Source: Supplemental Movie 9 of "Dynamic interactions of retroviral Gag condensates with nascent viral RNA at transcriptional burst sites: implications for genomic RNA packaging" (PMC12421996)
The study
The authors use live and fixed fluorescence imaging of quail fibroblast cells (QT6) to study where Gag goes in the cell and how it relates to unspliced viral RNA and to host transcription proteins.

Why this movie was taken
It is part of a test of whether Gag comes close to Med26, a subunit of the host Mediator complex, which is found throughout the nucleus. QT6 cells were transfected with two plasmids, VN-Med26 and Gag-VC, each carrying half of the fluorescent protein Venus. Green appears only where the halves come close enough to rebuild Venus; this joining is irreversible. No other marker is described. Spinning-disk z-stacks (0.45 µm steps) were taken every 10 min, starting about 8 h after transfection; xy drift was corrected. One panel, a 3D view in a gridded box, with a clock at bottom right (0:00 to about 2:50 h). Scale bar 2 µm.

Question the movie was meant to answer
How do the amount and distribution of the green signal behave over the imaging period?

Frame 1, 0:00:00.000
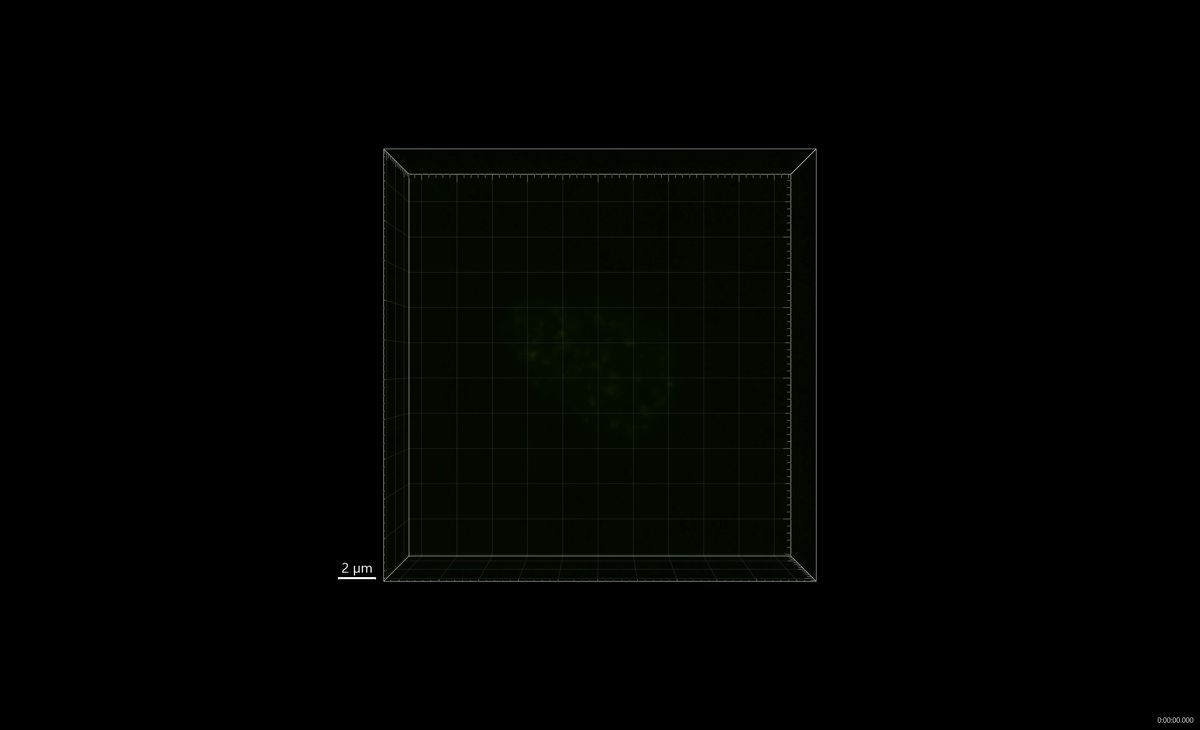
Gag, the structural polyprotein of Rous sarcoma virus, assembles virions at the plasma membrane, but in other work it also passes through the nucleus, entering by import signals and leaving by CRM1-dependent export [PMC7157774]. Nuclear Gag is thought to meet newly made, unspliced viral RNA there and select it for packaging. Med26 belongs to Mediator, which links transcription factors to RNA polymerase II, and Med26 helps recruit elongation factors [PMC7044329]. Gag and Med26 co-precipitate from nuclear extracts and colocalize in fixed QT6 cells [PMC11186191], so in a living cell they should come close enough for their Venus halves to join. Because joining is irreversible and the fluorophore needs time to mature, the signal records accumulated encounters, with a delay, and may hold together pairs that would otherwise separate.

About 8 h after transfection, this QT6 cell has already formed some Gag–Med26 complexes, but few. Reconstituted Venus is barely above background, as a weak haze with scattered small foci within an oval roughly 10 µm long and 6.5 µm wide. That size and shape, together with Med26's nuclear residence, suggest a nucleus, although no nuclear marker confirms it. The foci are spread through the oval rather than gathered at one site, so encounters probably occur at many places. The low level may reflect early expression of both proteins, slow Venus maturation, or infrequent contact.

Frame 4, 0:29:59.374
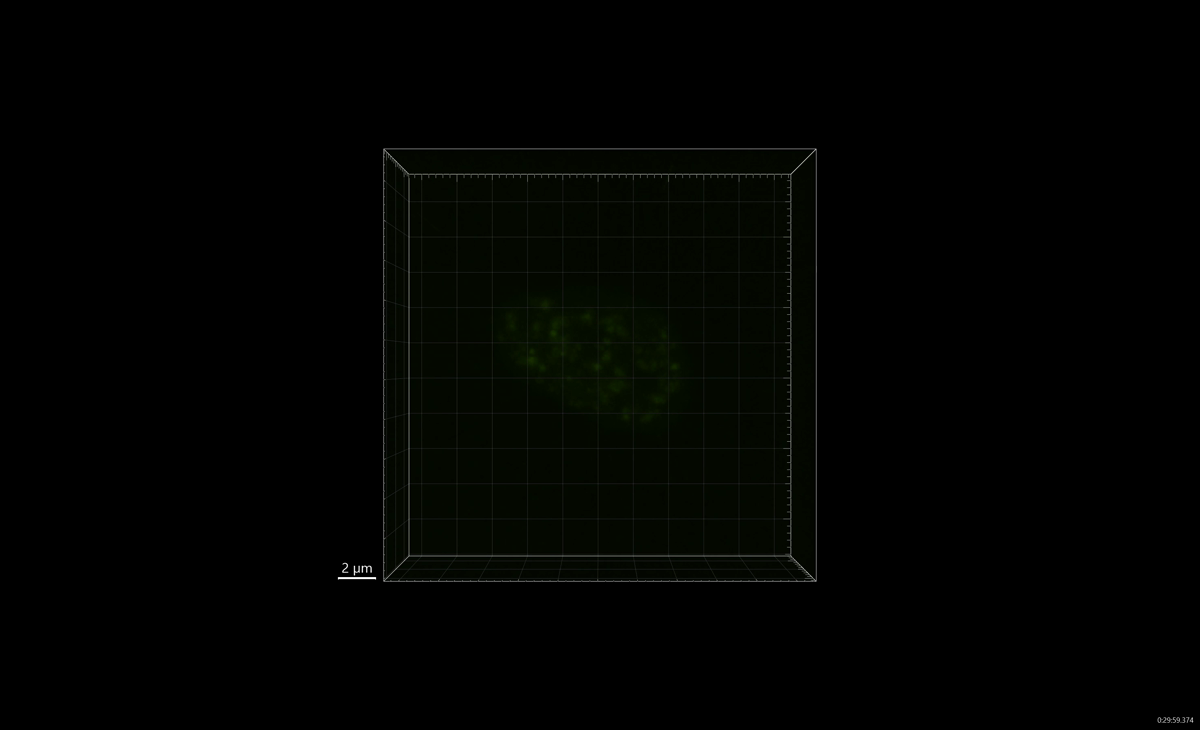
The cell is accumulating Gag–Med26 complexes: reconstituted Venus has risen at each 10-min step, and by 30 min more foci stand out and the haze between them is slightly stronger, though the signal remains dim. New pairs and earlier pairs whose fluorophore is only now maturing would both produce this rise. Rising expression from the plasmids probably contributes too, so the slope is not a binding rate.

The complexes build up at many sites across the oval rather than spreading from one. A few foci, including one at its margin, seem to hold roughly the same relative place while brightening, as if complexes were joining or forming at lasting sites. Chromatin-bound Mediator could anchor such sites, but 10-min sampling cannot show whether individual molecules stay or exchange. No signal appears outside the oval, although Gag in other work is abundant in the cytoplasm and at the plasma membrane. This supports the nuclear reading and suggests that Med26 keeps the joined pairs inside.

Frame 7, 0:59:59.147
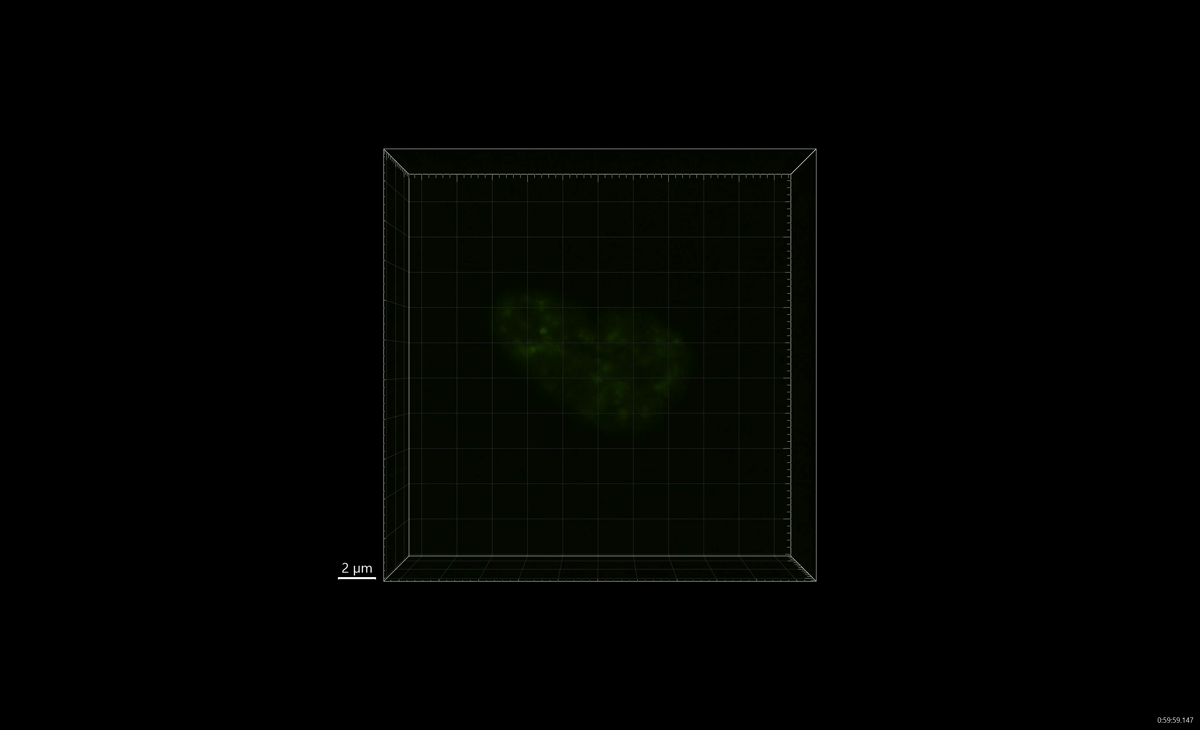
The nucleus, if the oval is one, is changing shape while it keeps its Gag–Med26 complexes inside. The signal-bearing region narrows toward one end by 50 min, and by 1 h a notch nearly 1 µm deep on one side separates a small lobe from a larger one. Cytoskeletal forces in a moving or reshaping fibroblast probably dent the nucleus, though tilting could contribute to this view. No Venus appears beyond the deformed outline, so the complexes stay confined.

Complexes still accumulate: total Venus rises by about 40% from 30 min to 1 h, but nearly all of this gain is diffuse. Some foci brighten at 40 min, then many in the larger lobe soften into a stronger haze, while the small lobe keeps a few bright ones. Joined pairs may be spreading through the nucleoplasm, but foci look broader across the whole region, so nuclear movement or defocus during the z-stack may be blurring them instead. The marginal focus dims by 1 h yet can still be followed along the moving edge, so at least one early site has lasted.

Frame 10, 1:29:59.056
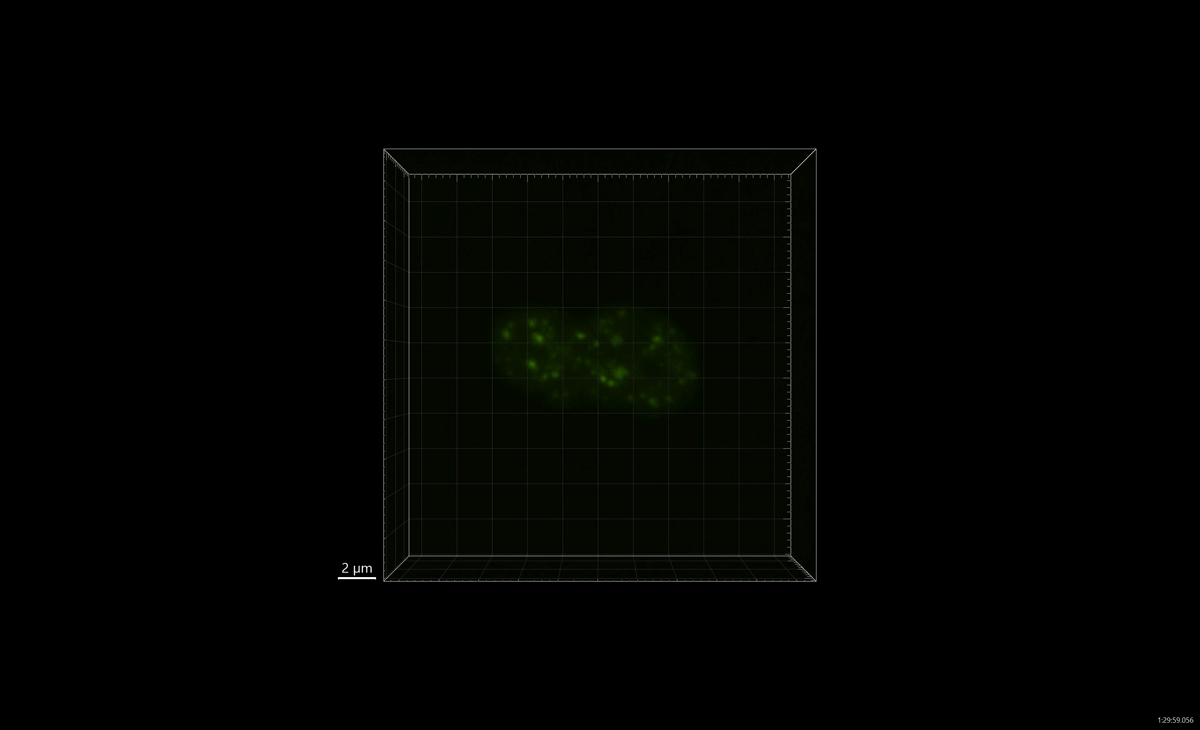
The cell is now concentrating Gag–Med26 complexes into discrete foci. Reconstituted Venus changes little until 1:10, then foci brighten by 1:20, first mainly in the smaller lobe, and by 1:30 bright foci of varied size stand out across both lobes, rising more than the haze between them. New complexes may be forming at, or gathering into, local clusters. In other work, Gag multimerizes with RNA and Mediator forms condensates with RNA polymerase II, so either could concentrate pairs, and irreversible Venus joining could stabilize them. A broad patch near the middle at 1:20 appears as several foci at 1:30, so sharper focus may explain part of the change.

The return of punctate signal weakens my earlier idea that pairs were spreading through the nucleoplasm; blurring now seems likelier. The presumed nucleus turns and its lobes become more equal, yet still confines the signal. Dim gaps in the larger lobe could be nucleoli, but no marker tests this.

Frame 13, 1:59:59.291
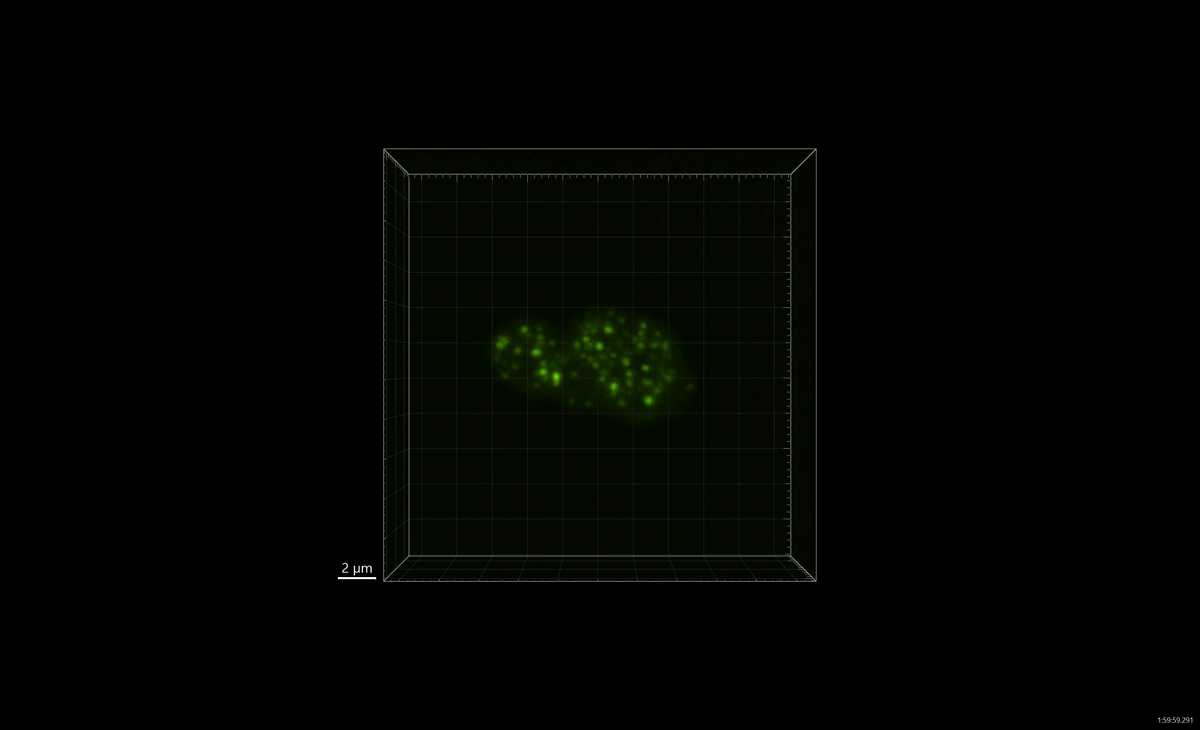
The cell keeps adding Gag–Med26 complexes, mostly to discrete foci. Reconstituted Venus rises at each step, by more than half over this half hour, and by 2:00 both lobes hold brighter foci, while the haze gains less. Many of the foci that now stand out are probably dim ones that have brightened, since the number that can be separated rises only slightly. Complexes therefore form or collect at many sites rather than merging into a few large bodies. Sharper focus may add to the effect, but the steady rise over three steps makes it an unlikely sole cause.

Some sites appear to last. Two bright foci in the larger lobe stay about 2 µm apart from 1:40 to 2:00 as the presumed nucleus shifts, and a cluster at the smaller lobe's outer edge also persists. This supports the idea of anchored sites, perhaps on chromatin or held by Gag–RNA assemblies, though irreversible joining could prolong them.

The cleft between the lobes deepens, but haze still bridges them and no signal escapes. Foci now overlie part of the formerly dim area in the larger lobe. The view superimposes different depths, so foci above or below a nucleolus would look the same, and the nucleolus suggestion stays open.

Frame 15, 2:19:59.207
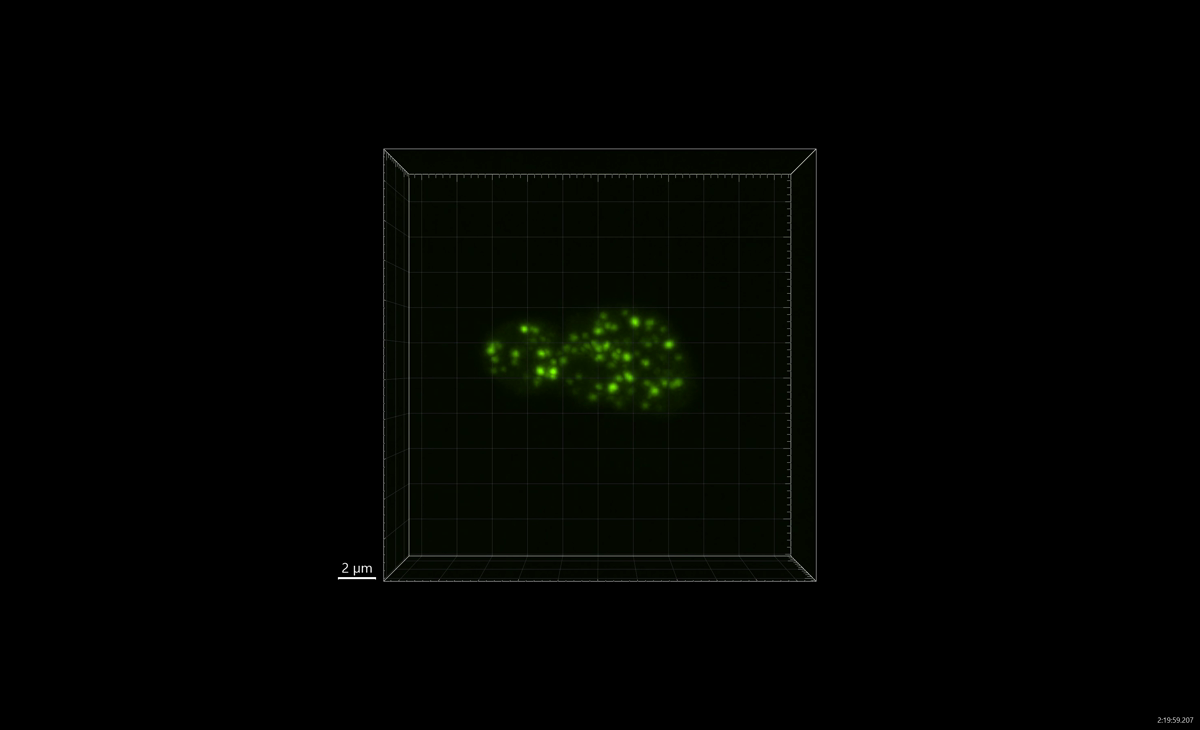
The cell is now loading Gag–Med26 complexes mainly into foci that already exist. Venus brightens at both 10-min steps, most clearly by 2:20, while the haze between foci rises little. Pairs may form within these sites or be captured there soon after joining; Venus maturing in place would also brighten them.

Lasting sites gain support. The outer-edge cluster and the pair beside the cleft persist in the smaller lobe, as do two bright foci in the larger lobe, while the presumed nucleus lengthens slightly. The pair beside the cleft lies less than about 1 µm apart yet stays separate. That is easier to explain by anchoring, perhaps to chromatin or Gag–RNA assemblies, than by freely fusing droplets, although Venus joining could itself stiffen the assemblies.

By 2:20 small foci also line the neck between lobes, suggesting one continuous, constricted nucleus. The signal remains confined within it.

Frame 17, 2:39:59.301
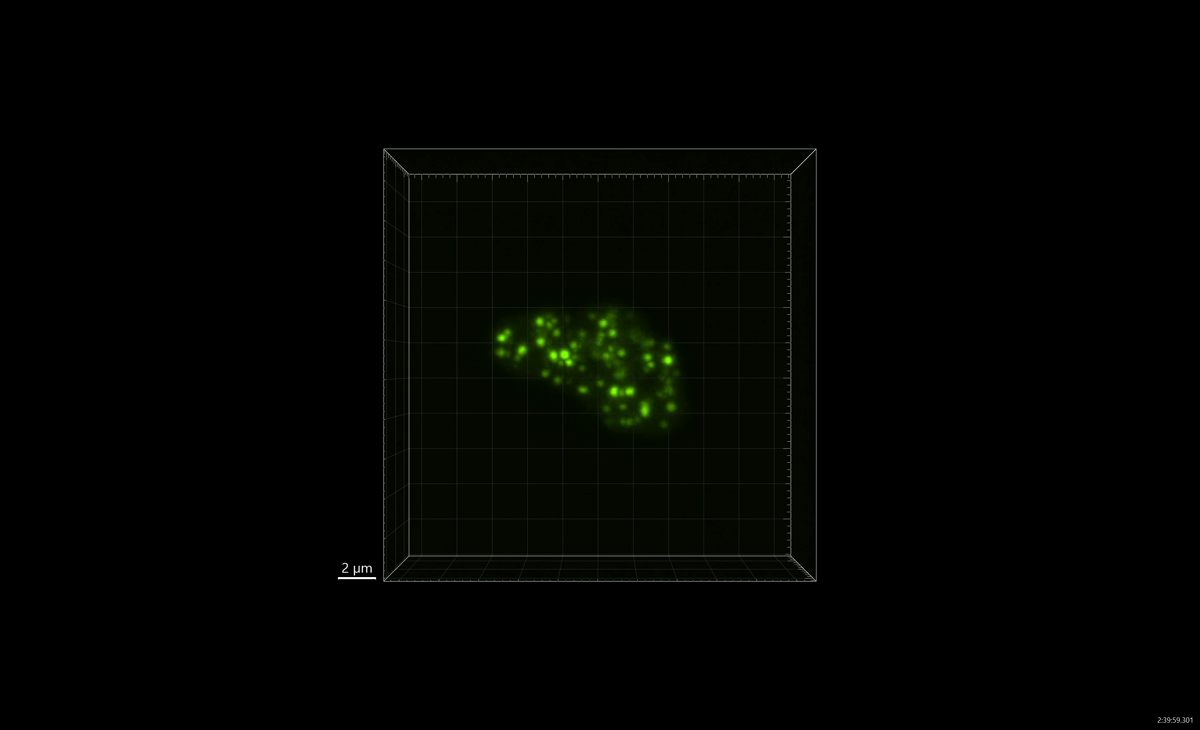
The cell is still loading Gag–Med26 complexes into foci at 2:30, when Venus rises by about 16% across both lobes. It shows no further net gain at 2:40. Part of the larger lobe also looks blurred at 2:40, and its small foci become harder to separate, so a focus change can explain both the pause and the apparent fall in focus number. The brightest foci gain intensity but little width, staying near 0.5 µm, so brighter sites are better supported than fewer, larger ones.

Beside the former cleft, the close pair becomes part of a tight group by 2:30, when a small satellite is visible against the brighter focus. By 2:40 the two main foci are still distinct, about 0.65 µm apart, and both remain bright. Their persistence over 40 min still fits anchored or slowly mixing assemblies better than freely fusing droplets. In the larger lobe, an elongated focus at 2:40 could be two foci joining or overlapping in depth, and 10-min sampling cannot separate these.

The presumed nucleus bends at 2:30, then its neck broadens slightly by 2:40 as foci spread across it. That strengthens the reading of one continuous, flexible nucleus rather than one dividing in two, and its signal remains confined.

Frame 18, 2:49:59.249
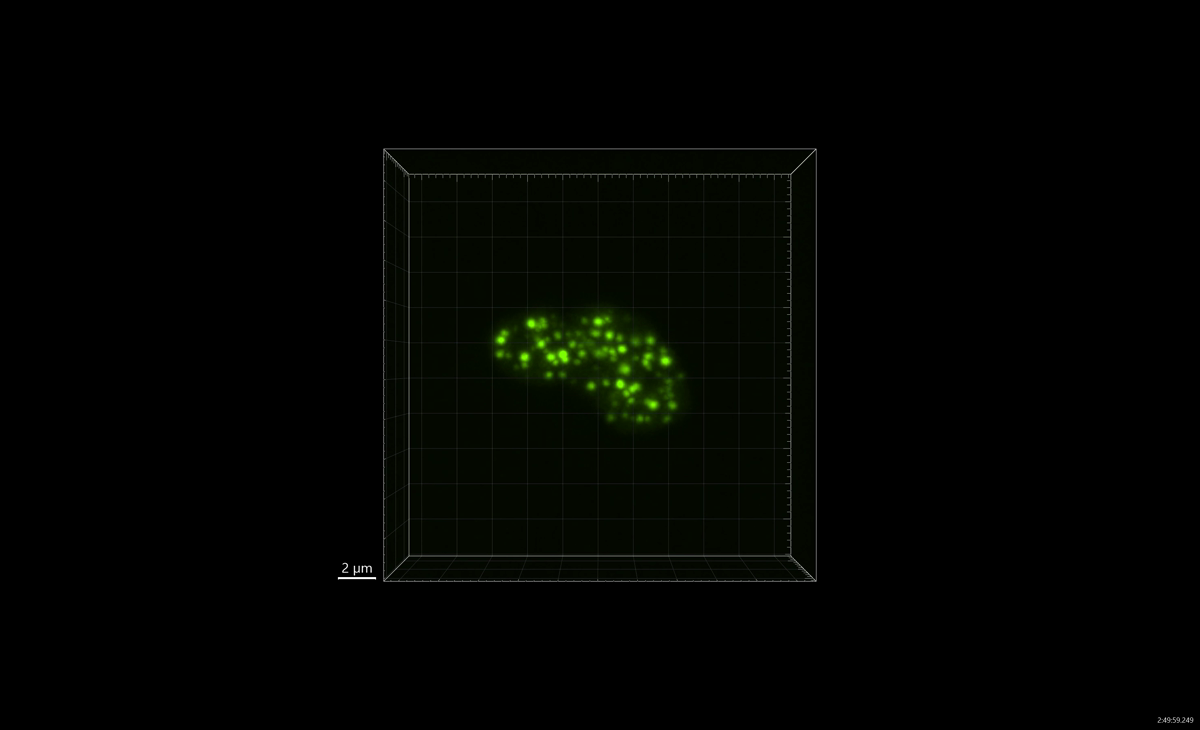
The cell ends the movie with Gag–Med26 complexes held in many separate foci, and still appears to be adding to them. Venus rises by nearly a fifth in the last 10 min, in both lobes. Part of the larger lobe that was hazy at 2:40 now resolves into distinct foci, so sharper focus probably explains some of the change there. The very brightest sites reach the display limit, which hides part of their gain.

The small lobe keeps its arrangement: the outer-edge cluster and the tight group beside the former cleft are both recognizable, with neighbours about 0.7 µm apart, touching but not fully merged. The elongated focus now looks like a bright focus with a shoulder, so two adjacent foci seem likelier than completed fusion. Slow, constrained assemblies fit this. In other work most nuclear Gag in condensates is immobile, with only about a quarter exchanging after photobleaching [PMC11769450]. Ties to chromatin or to cellular RNA could add constraint, and irreversible Venus joining could also stabilize the foci.

The presumed nucleus curves into a bean shape without separating. Over nearly 3 h, complexes have accumulated mainly in dispersed foci, always inside it.

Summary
Rous sarcoma virus Gag assembles virions at the plasma membrane, but in other work it also visits the nucleus, probably to select unspliced viral RNA. When Gag comes close to Mediator's Med26 subunit, which it co-precipitates with in earlier work [PMC11186191], their Venus halves join irreversibly, so this cell's signal adds up past encounters, delayed by fluorophore maturation. At 0:00, about 8 h after transfection, the cell holds few complexes, seen as faint haze and small foci in an oval about 10 µm long that is probably the nucleus. Total Venus doubles by 0:30 and nearly triples by 1:00, with the later gain mostly diffuse, perhaps because foci are blurred. After a pause at 1:10, complexes become concentrated in discrete foci from about 1:20, and these brighten through 2:00. By 2:20 some recognizable foci persist and brighten, and by 2:50 many bright, separate foci fill the region. Meanwhile the presumed nucleus becomes notched by 1:00, clearly two-lobed by 2:00 and bean-shaped by 2:50, without separating. New joining, maturation and rising plasmid expression could all contribute to the gain.

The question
Reconstituted Venus increases roughly tenfold over the 2 h 50 min and becomes distributed as many discrete foci throughout the presumed nucleus. The 0:00 frame shows dim haze with a few weak foci; total signal is nearly three times higher at 1:00, between five and six times at 2:00, and about ten times at 2:50. It rises at most steps, pausing at 1:10 and at 2:40, when part of the region looks blurred. From about 1:40 the number of separable foci stays near 60 to 65 while they brighten, although crowding hides some. The brightest foci widen little, they do not collapse into one body, and no signal appears outside the region. The movie answers the question clearly for this cell. The fold change is approximate, because it comes from displayed brightness, the start is close to background and the brightest late foci reach the display limit. It only partly supports the wider claim, because one cell without a nuclear marker or non-interacting control cannot show that proximity is specific or direct.

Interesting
The presumed nucleus changes from oval to two-lobed to bean-shaped while retaining its complexes. Cytoskeletal force on a flexible nucleus could cause this, as could stress from transfection or imaging. The reshaping is fairly certain; its cause is not. Lamin and DNA labels, untransfected controls and actomyosin inhibition would test it.

Many neighbouring foci stay separate, and some keep their arrangement as the nucleus moves: one pair in the small lobe remains resolved, mostly 0.65 to 0.75 µm apart, from 2:00 to 2:50. Chromatin or RNA could anchor them, slow Gag exchange within condensates [PMC11769450] could keep them from mixing, or Venus joining could stiffen them. No viral genome is described in these cells, so viral RNA is not a likely anchor here. Confidence is moderate, because tracking at 10-min steps is uncertain. Faster imaging with labelled chromatin and RNA, photobleaching and a reversible reporter would help.

Complexes remain nuclear although Gag normally exits. Med26 may retain joined Gag, or exported complexes may be too dim to detect. Confinement is clear at this sensitivity; retention is a guess. Separately tagged Gag, with and without Med26 fusion or CRM1 inhibition, would test whether joining traps Gag.

